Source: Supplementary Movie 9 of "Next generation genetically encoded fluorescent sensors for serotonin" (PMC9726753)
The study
The authors build a family of serotonin sensors (sDarken) from the human 5-HT1A receptor, with a circularly permuted GFP in place of its third intracellular loop. The sensor is bright without serotonin and dims when serotonin binds. They test it in HEK cells, brain slices and living mice.

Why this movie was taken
It is a photostability test of the sensor in neurons. Single CA1 pyramidal neurons in organotypic hippocampal slices from Wistar rats were electroporated with sDarken (green) and a red cytosolic protein, tdimer2; a separate movie covers tdimer2, and only green is visible in the frames checked here. No serotonin application is described for this recording. It is one panel, without printed labels, clock or scale bar; the text does not say which part of the neuron is in view. The laser scans continuously for 1 min (930 nm is the stated sDarken wavelength): 470 frames of 128 x 128 pixels at 7.8 Hz, about 128 ms per frame. Pixel size is not given.

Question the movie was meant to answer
How does the green sensor signal behave over 1 min of continuous two-photon excitation?

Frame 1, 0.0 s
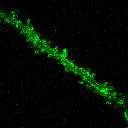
A stretch of a single CA1 pyramidal neuron, most likely a dendrite, crosses the field carrying sDarken. Short knobs project from its sides, the clearest near mid-length, as expected of dendritic spines, the sites of most excitatory input to these cells. The surrounding tissue is dark because only the electroporated neuron makes the sensor.

sDarken keeps the seven-helix serotonin-binding core of the 5-HT1A receptor, but circularly permuted GFP replaces the third intracellular loop, a main G-protein contact in the native receptor. Serotonin binding shifts the helices and dims the GFP. Bleaching by the laser would also dim it, and so could be mistaken for serotonin release. This recording therefore asks how much signal is lost with no serotonin described as added.

At the start, the sensor fluoresces along the whole process and into the knobs, so it has folded and reached this distant compartment. Much of it is probably unbound, since slice culture cuts the raphe axons that supply serotonin, but one frame cannot show occupancy. Just beyond the mid-length knob the sensor is already somewhat stronger along the flanks of the shaft than down its middle. The cytosolic tdimer2, shown for the same stretch in its companion movie, instead peaks down the middle in a band about half as wide. sDarken therefore behaves mainly as a membrane protein, with blur partly filling the centre, though a smaller internal pool cannot be excluded. The fine speckle is largely photon noise, not receptor clusters.

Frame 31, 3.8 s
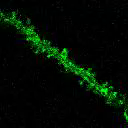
The sensor holds its brightness through the first 30 or so scans: by eye, the dendrite and its knobs fluoresce about as strongly as at the start. cpGFP-based sensors can lose signal quickly when illumination begins, as some chromophores enter dark states, but no such early drop stands out here. Nor is there the dimming that a large rise in bound serotonin would cause. Steady light does not show that the sensor is empty, since constant occupancy would look the same.

The mid-length knob and a smaller one on the opposite flank further along keep their places, which strengthens the reading of spines. A brighter patch in the far half also persists, so it is real structure, probably a spine overlapping the shaft along the viewing axis or locally denser membrane. The fine speckle, by contrast, rearranges between frames and softens at times through video compression, so it does not report receptor movement.

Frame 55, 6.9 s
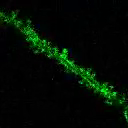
The dendrite's total sDarken signal holds after about 7 s of scanning, but its two ends change in opposite directions. The upstream end loses about 9% of its signal between 3.8 and 6.9 s while the far end gains about 7%. Bleaching would lower both ends, and a local serotonin release has no reason to brighten the other. In the companion recording tdimer2, which does not sense serotonin, also brightens at the far end and weakens slightly upstream. The dendrite is therefore more likely tilting or shifting slightly through the focal plane as the slice moves.

Fresh sensor arriving from outside the field probably cannot explain the steady total. Membrane receptors in other cells typically diffuse only about a micrometre in this time, and the laser covers the whole visible stretch. More likely, most of the chromophores here are surviving.

The mid-length knob keeps its place and at times resolves into a rounded head on a narrower base, which further supports a spine. Its changing outline is too close to the noise to count as spine motility.

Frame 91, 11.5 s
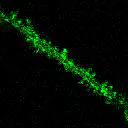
SDarken stays bright in this dendrite through 11.5 s, about 90 scans, and the whole-dendrite signal is within about 1% of its level at 6.9 s. The upstream end reaches its lowest point near 8 s and then regains its brightness, while the far end peaks at about the same time and begins to fade. Bleached chromophores would not return like this. tdimer2 at the far end rises and falls in step, so the swing most likely comes from slow movement of the slice through focus. No sustained loss suggests a large rise in serotonin binding.

The mid-length spine keeps pace with the shaft. A spine holds few sensor molecules, and in other neurons a narrow neck slows membrane exchange with the shaft (PMC4739495), so losses there would be poorly replenished. Its persistent signal therefore favours surviving chromophores over resupply. The smaller knob on the opposite flank flickers in strength but keeps its place, as expected from a structure giving few photons per scan.

The dendrite also shows no beading or swelling, common signs of severe photodamage. That argues against gross injury, though subtler stress would not show here.

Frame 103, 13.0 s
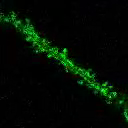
The dendrite does not visibly change over these 1.5 s: sDarken still fluoresces along the shaft and in the mid-length spine after about 100 scans. The shaft looks slightly softer and dimmer in places, but by no more than neighbouring frames differ, so neither bleaching nor serotonin binding can be read from it.

Fainter knobs are easier to recognise now. One near the upstream end of this stretch and one on the flank opposite the mid-length spine, further along, keep their positions from frame to frame, so they are probably spines too. They likely look weak because they hold little sensor membrane or lie partly outside the focal plane. Their persistence also argues against a large focus drift, which could otherwise mimic or hide a change in sensor brightness. No dip shared by shaft and spines lasts across these frames, though a small or very brief serotonin signal could be lost in the photon noise.

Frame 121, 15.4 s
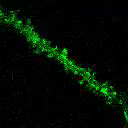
The dendrite again shows no sustained change: a quarter of the way through the minute, after about 120 scans, sDarken still fluoresces along the shaft and in the mid-length spine. The shaft turns grainier and its edge more ragged in the latest frame, but this appears abruptly and along the whole process at once, as a change in video compression would, so it does not show membrane breaking up or receptors clustering.

The brighter patch in the far half stays bright and in place. If sensor there were being bleached faster than elsewhere, or binding more serotonin, the patch should fade toward the level of the neighbouring shaft, and it does not. Its stability fits a lasting local excess of sensor membrane, such as a spine lying over the shaft, though slow exchange of receptors within it would be invisible. A loss of a few percent, shared by the whole dendrite, could still escape the eye.

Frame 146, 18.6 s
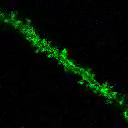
The dendrite keeps its total sDarken signal after about 145 scans, and the mid-length spine fluoresces much as it did 3 s earlier. Its ends swing again: the upstream end loses about 10% and the far end gains about 8%. tdimer2 brightens with the far end, so this is again better explained by movement through focus than by bleaching or serotonin. The graininess seen at 15.4 s gives way to a smoother shaft and then returns in patches, which supports compression and photon noise over membrane breakup or receptor clustering.

The small knob on the flank opposite the mid-length spine, further along, now stands out as a bright spot separated from the shaft by a darker gap. It has kept its place, and tdimer2 fills it faintly in the companion recording, so this is most likely a spine head of the same neuron on a neck too thin, with too little sensor membrane, to show above the noise. If so, exchange with the shaft is probably slow, and its continued signal again favours surviving chromophores over resupply. Its flicker is too large to measure any bleaching there, and a small loss or serotonin response confined to this spine would be missed.

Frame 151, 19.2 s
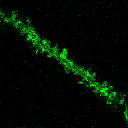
The dendrite shows no sustained change over these 0.6 s: after about 150 scans, sDarken still fluoresces along the shaft and in the mid-length spine, with no progressive dimming from bleaching or serotonin binding.

The shaft softens slightly, then turns grainy along its whole length within a single scan, about 30 frames after the similar jump at 15.4 s, which fits a periodic refresh in video compression. Receptors could hardly rearrange that fast: in other cells, membrane receptors typically diffuse only a few tenths of a micrometre in 128 ms. The brighter, rounder base of the mid-length spine in the latest frame arrives with this jump, so it does not show sensor gathering there or the spine changing shape. The small spine on the opposite flank looks weaker in that frame, but its signal already varied at least as much among the preceding scans, so a local serotonin response cannot be inferred.

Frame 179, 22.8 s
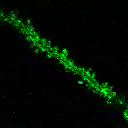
The dendrite keeps its sDarken signal with no sustained change: after nearly 180 scans, over a third of the minute, the shaft and mid-length spine are about as bright as at 19.2 s. The small spine on the opposite flank is distinct again, so its weakening at 19.2 s was not lasting bleaching. A brief serotonin response there is not excluded, but noise explains the dip more simply. The rounded base of the mid-length spine blends back into the shaft within about a second, as expected if it was not gathered sensor.

The steady signal also bears on the cell's interior. The cpGFP sits on the cytosolic face of the receptor, and many cpGFP sensors dim when their surroundings acidify. If sDarken shares that sensitivity, a large, sustained acidification from strong activity or laser stress should have darkened shaft and spines together, which is not seen. Two opposing changes could cancel, but nothing here suggests that.

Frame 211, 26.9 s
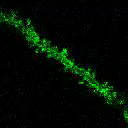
The dendrite's sDarken signal falls slightly, by about 3% overall, between 22.8 and 26.9 s. The loss is greatest at the far end, which fades by about 12%, while the upstream end brightens by about 7% and the mid-length spine stays nearly steady. tdimer2 fades at the far end over the same seconds, and it does not sense serotonin, so the change is most likely another swing through focus. The sparser, more broken shaft in the latest frame appears at once along its whole length, 60 frames after the similar jump at 19.2 s. This fits the compression refresh proposed there, not bleaching or serotonin binding.

Newly made sensor is unlikely to be masking a larger loss. GFP chromophores typically take minutes or longer to mature, and a receptor must also be trafficked to the dendrite, so this signal most likely comes from molecules present at the start.

The knob near the upstream end briefly stands apart from the shaft at about 26 s, in its usual place, which supports a spine head on a thin, dim neck. A small knob on the opposite flank, upstream of the mid-length spine, also recurs in place and is probably another spine.

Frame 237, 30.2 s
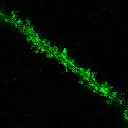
The dendrite keeps its sDarken signal: at the halfway point, after about 235 scans, the shaft and mid-length spine are about as bright as at 26.9 s. The far end has regained about 6% while the upstream end has slipped by about 5%, the same opposed swing as before. A steady loss of 0.1% per scan would by now have removed about a fifth of the signal. The dendrite as a whole is only about 3% below its starting level, so bleaching must be much slower, and any gradual rise in bound serotonin must be small.

The mid-length spine looks pointed in some scans from about 28.5 s onward, but the width of its head does not change beyond the scan-to-scan scatter. Actin can reshape spine heads within seconds, but nothing here shows it.

A thin streak on the opposite flank, just downstream of the mid-length spine, is clear in the latest frame. A short stub has held sensor at that place since the start, and tdimer2 also enters it, so this is probably a dim spine and not a new filopodium.

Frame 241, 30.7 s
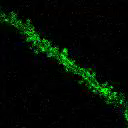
The dendrite keeps its sDarken signal with no sustained change: over these 0.5 s, to about 240 scans, the shaft, mid-length spine and far-half patch stay about as bright. The coarser shaft in the latest frame appears all at once, 30 frames after the jump at 26.9 s, so it is probably another compression refresh, not bleaching or serotonin binding.

That refresh helps with two shapes seen at 30.2 s. The mid-length spine shows a broad, rounded head again, already visible at 30.4 s, so its pointed outline was noise and not actin-driven reshaping. The thin streak on the opposite flank loses its sharp outline in the refreshed frame, but the sensor signal at that place does not fall. A filopodium has therefore not retracted. The short stub is still there, and its sharp, elongated look was probably noise carried between frames.

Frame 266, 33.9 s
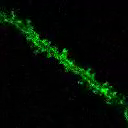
The dendrite keeps its sDarken signal: after about 265 scans, the shaft, mid-length spine and far-half patch fluoresce about as strongly as at 30.7 s. Neither bleaching nor a lasting rise in bound serotonin is evident.

The far end brightens by nearly a tenth to a peak at about 32 s and then falls back, while the upstream end dips and recovers. tdimer2 peaks at the far end at the same moment, so the dendrite is still swinging slowly through focus, with peaks roughly 11 to 13 s apart so far.

The mid-length spine keeps a rounded head through most of these frames. The stub just downstream of it on the opposite flank stays in place, which favours a short, dim spine over a filopodium.

Toward the far end, the dendrite dims and then brightens again at the edge of the field. tdimer2 also fades along this stretch, so the shaft probably leaves the focal plane there. The bright edge holds sensor but little tdimer2, so it may be a thin, membrane-rich part of the cell, such as spines; this single plane cannot identify it.

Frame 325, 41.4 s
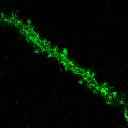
The dendrite keeps most of its sDarken signal two-thirds through the minute, after about 325 scans: it is about 5% below its starting level, and the mid-length spine is unchanged. Most of that deficit lies at the far end, which has faded by nearly a fifth from its peak at 32 s to about 39 s, while the upstream end brightened. tdimer2 dips at the far end together with it, so focus explains this better than bleaching or serotonin. A steady loss of 0.1% per scan would by now have removed over a quarter of the signal, so bleaching is far slower than that.

The small spines also last. The knob near the upstream end and those on the flank opposite the mid-length spine stay in their usual places. Their signals rise and fall with the movement, so they cannot give separate bleaching rates.

One knob in the far half, on the same flank as the mid-length spine, is by contrast about 15% brighter than at 33.9 s. Its tdimer2 rises as well, so its head is probably coming into better focus, or enlarging, rather than gathering receptor alone.

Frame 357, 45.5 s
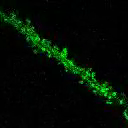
The dendrite regains sDarken signal: three-quarters through the minute, after about 355 scans, it is about 3% brighter than at 41.4 s and close to its starting level. The far end recovers by about a tenth while the upstream end weakens slightly. Bleaching cannot reverse in this way, and tdimer2 recovers at the far end too, so the slow swing through focus continues.

The knob in the far half, on the same flank as the mid-length spine, is now about half as bright again as in the first scans and is split from the shaft by a narrow darker gap. tdimer2 in it has held up while tdimer2 elsewhere in the dendrite has faded. Both labels therefore point to a real spine head, lying close against the dendrite, that has come into better focus or enlarged.

The shaft also turns coarser along its length in the latest frame. This falls a few scans short of the 30-scan compression rhythm, so photon noise may contribute. The far-half patch looks more broken there, but it was compact 0.6 s earlier, so sensor dispersal is not shown.

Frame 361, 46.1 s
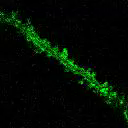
The dendrite keeps its sDarken signal with no sustained change: over these 0.6 s, to about 360 scans, the shaft, mid-length spine and small spine on the opposite flank stay about as bright, so neither bleaching nor serotonin binding is evident.

The finer grain in the latest frame appears along the whole shaft at once, back on the 30-scan compression rhythm. The dark tissue around it, where no cell makes the sensor, becomes more speckled in the same scan, so the change cannot come from receptors. The mid-length spine's narrowing at 45.9 s and broader head one scan later are likewise not evidence of actin-driven motility.

The far-half patch is compact again, which further argues against sensor dispersal. The nearby knob stays bright and in place. The gap beside it is hard to see in this single grainy scan, but averaged over these scans it still holds only about half the signal of the knob or the shaft. The knob is therefore still best read as a separate spine head.

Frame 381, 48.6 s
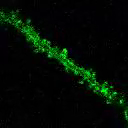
The dendrite keeps its sDarken signal with no sustained change: four-fifths through the minute, after about 380 scans, the shaft, mid-length spine and far-half patch are roughly as bright as at 46.1 s, so neither bleaching nor a lasting rise in bound serotonin is evident. The upstream end, which looked slightly weak at 45.5 s, has not dimmed further, so that was probably noise or focus rather than the start of local loss.

The small spine on the flank opposite the mid-length spine stays in place, and at 47.7 and 48.2 s a faint bridge links its spot to the shaft. This fits the thin neck inferred earlier, though the bridge is near the noise and is lost again in the latest frame. On the same flank, just beyond the far-half patch, another weak knob recurs in place and is probably a further spine.

The coarser shaft in the latest frame falls about ten scans before the next expected compression refresh, so that rhythm does not explain it. Photon noise or irregular compression is likelier than receptor clustering.

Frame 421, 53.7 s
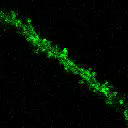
The dendrite keeps its sDarken signal with no sustained change: nine-tenths through the minute, after about 420 scans, the shaft, mid-length spine and far-half patch are roughly as bright as at 48.6 s. A steady loss of 0.1% per scan would by now have removed about a third of the signal, so bleaching is probably slower than that. Any lasting rise in bound serotonin must likewise be too small to see.

The coarser shaft in the latest frame falls on the 30-scan compression rhythm, so it does not show receptor clustering. Because such a frame probably carries little over from earlier ones, the structures it shows are better evidence. The mid-length spine and the knob near the upstream end both appear there in their usual places, and a faint stalk joins that knob to the shaft in several earlier scans, further supporting a spine head on a thin neck. The small spine on the flank opposite the mid-length spine is weaker but still present, within its usual flicker.

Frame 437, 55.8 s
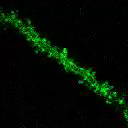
The dendrite keeps its sDarken signal. After about 435 scans, the shaft, mid-length spine and far-half patch are roughly as bright as at 53.7 s, so neither bleaching nor a lasting rise in bound serotonin is evident. The far end brightens by about a tenth as the upstream end weakens, the same slow swing through focus, and tdimer2 again follows at the far end. The shaft also keeps its calibre without beading or swelling, extending the case against gross laser injury made at 11.5 s.

The small spine on the flank opposite the mid-length spine is distinct again from 54.8 s, so its weakness at 53.7 s was not lasting bleaching. The knob near the upstream end is now fainter but still in place, within the flicker expected from so little sensor.

In the dim stretch toward the far end, a compact spot holds its position and is now clearly brighter than when the far end was at its dimmest, near 39 s. Unbleached sensor can hardly have arrived so quickly at one fixed spot. The spot is more likely a spine head, or a bit of shaft, that has moved into focus, which favours a focal-plane explanation for the dimness around it over local sensor loss.

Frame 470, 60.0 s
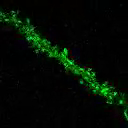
The dendrite ends the minute with its sDarken signal nearly intact: after 470 scans the last few seconds average only about 2% below the first few, less than the reversible swings in between. The mid-length spine and far-half patch are roughly as bright as at the start. The sparser upstream shaft is a real local fall of about 8% since 55.8 s. It comes as the far end passes another peak, so it fits the slow swing through focus better than bleaching confined to one end. tdimer2 on the same dendrite loses about a fifth of its signal over the minute in the companion recording, which shows that the scanning was strong enough to bleach a fluorophore and that such a loss would be noticed. Under similar illumination, a large, fast dimming of sDarken would therefore be hard to blame on bleaching alone. Without added serotonin, however, this recording cannot show that the surviving sensor still responds.

The knob near the upstream end is distinct again, so its faintness at 55.8 s was not lasting bleaching. The far-half knob on the mid-length spine's flank looks loop-like at 56.5 and 57.2 s, with a dark gap beside the shaft, as expected of a spine head lying close to it.

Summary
A CA1 pyramidal neuron carries sDarken along a process that is most likely a spiny dendrite. In this sensor, serotonin binding to the 5-HT1A core shifts the receptor's helices and dims the attached cpGFP. Bleaching would dim it too, so the two can be confused.

From 0.0 s the sensor is stronger along the flanks of the shaft than down its middle and fills the spines, as a membrane protein should. The dendrite's total signal never strays more than about 6% from its starting level. It is lowest at about 34 to 42 s, recovers by 45.5 s, and ends at 60.0 s only about 2% below the first few seconds. The mid-length spine and the brighter far-half patch hold their level.

The two ends do change. The far end brightens near 8, 21, 32, 45 and 58 s and fades between, by about 10% either way, while the upstream end tends to do the opposite. Cytosolic tdimer2, which does not sense serotonin, follows the far-end swing, so the slice is probably moving slowly through focus. No lasting, large serotonin-like dimming occurs, and the shaft does not bead or swell. Steady signal does not reveal how much sensor is bound.

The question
The sensor signal stays nearly constant over 1 min of continuous two-photon excitation. The net loss of about 2% is smaller than the reversible swings, so it sets an upper range for bleaching and does not prove any. Two companion movies give this meaning. tdimer2 on the same dendrite loses about 20%, so the laser was strong enough to bleach and the loss was measurable. In another slice culture of this study, 10 μM serotonin removes about 70% of the sDarken signal, so bleaching on the scale seen here could not imitate such a response. The limits are the compressed video, the focus swing and possible exchange of membrane sensor. A trace from raw data in which the sensor is corrected for movement would tighten the bleaching rate. Without added serotonin, the movie cannot show that the surviving sensor still responds.

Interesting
First, sDarken outlines the shaft as two flanking lines about twice as far across as the tdimer2 core. Most of the sensor is therefore probably at or near the surface membrane, with blur filling the centre (good confidence). A smaller internal pool that would not meet extracellular serotonin is still possible. Labelling surface receptors with an impermeant tag would test it.

Second, the far-half patch stays bright from 0.0 to 60.0 s, and tdimer2 shows only a slight peak there. Greater local volume is therefore unlikely to be the main cause; an overlying spine or extra membrane fits better. A z-stack would separate these.

Third, a knob in the far half, on the mid-length spine's flank, becomes about half as bright again between the first scans and 45.5 s, while its tdimer2 holds up as the rest of the dendrite's tdimer2 fades. Its head probably came into better focus or enlarged (moderate confidence). Repeated z-stacks during scanning would tell focus from growth.

Fourth, a small spot on the flank opposite the mid-length spine keeps its place and also contains tdimer2, so it is most likely a spine head on an unresolved neck. Its persistence suggests surviving sensor, but exchange was not measured. Selective photobleaching of the head would show how fast sensor returns, and local serotonin application would test whether it responds.

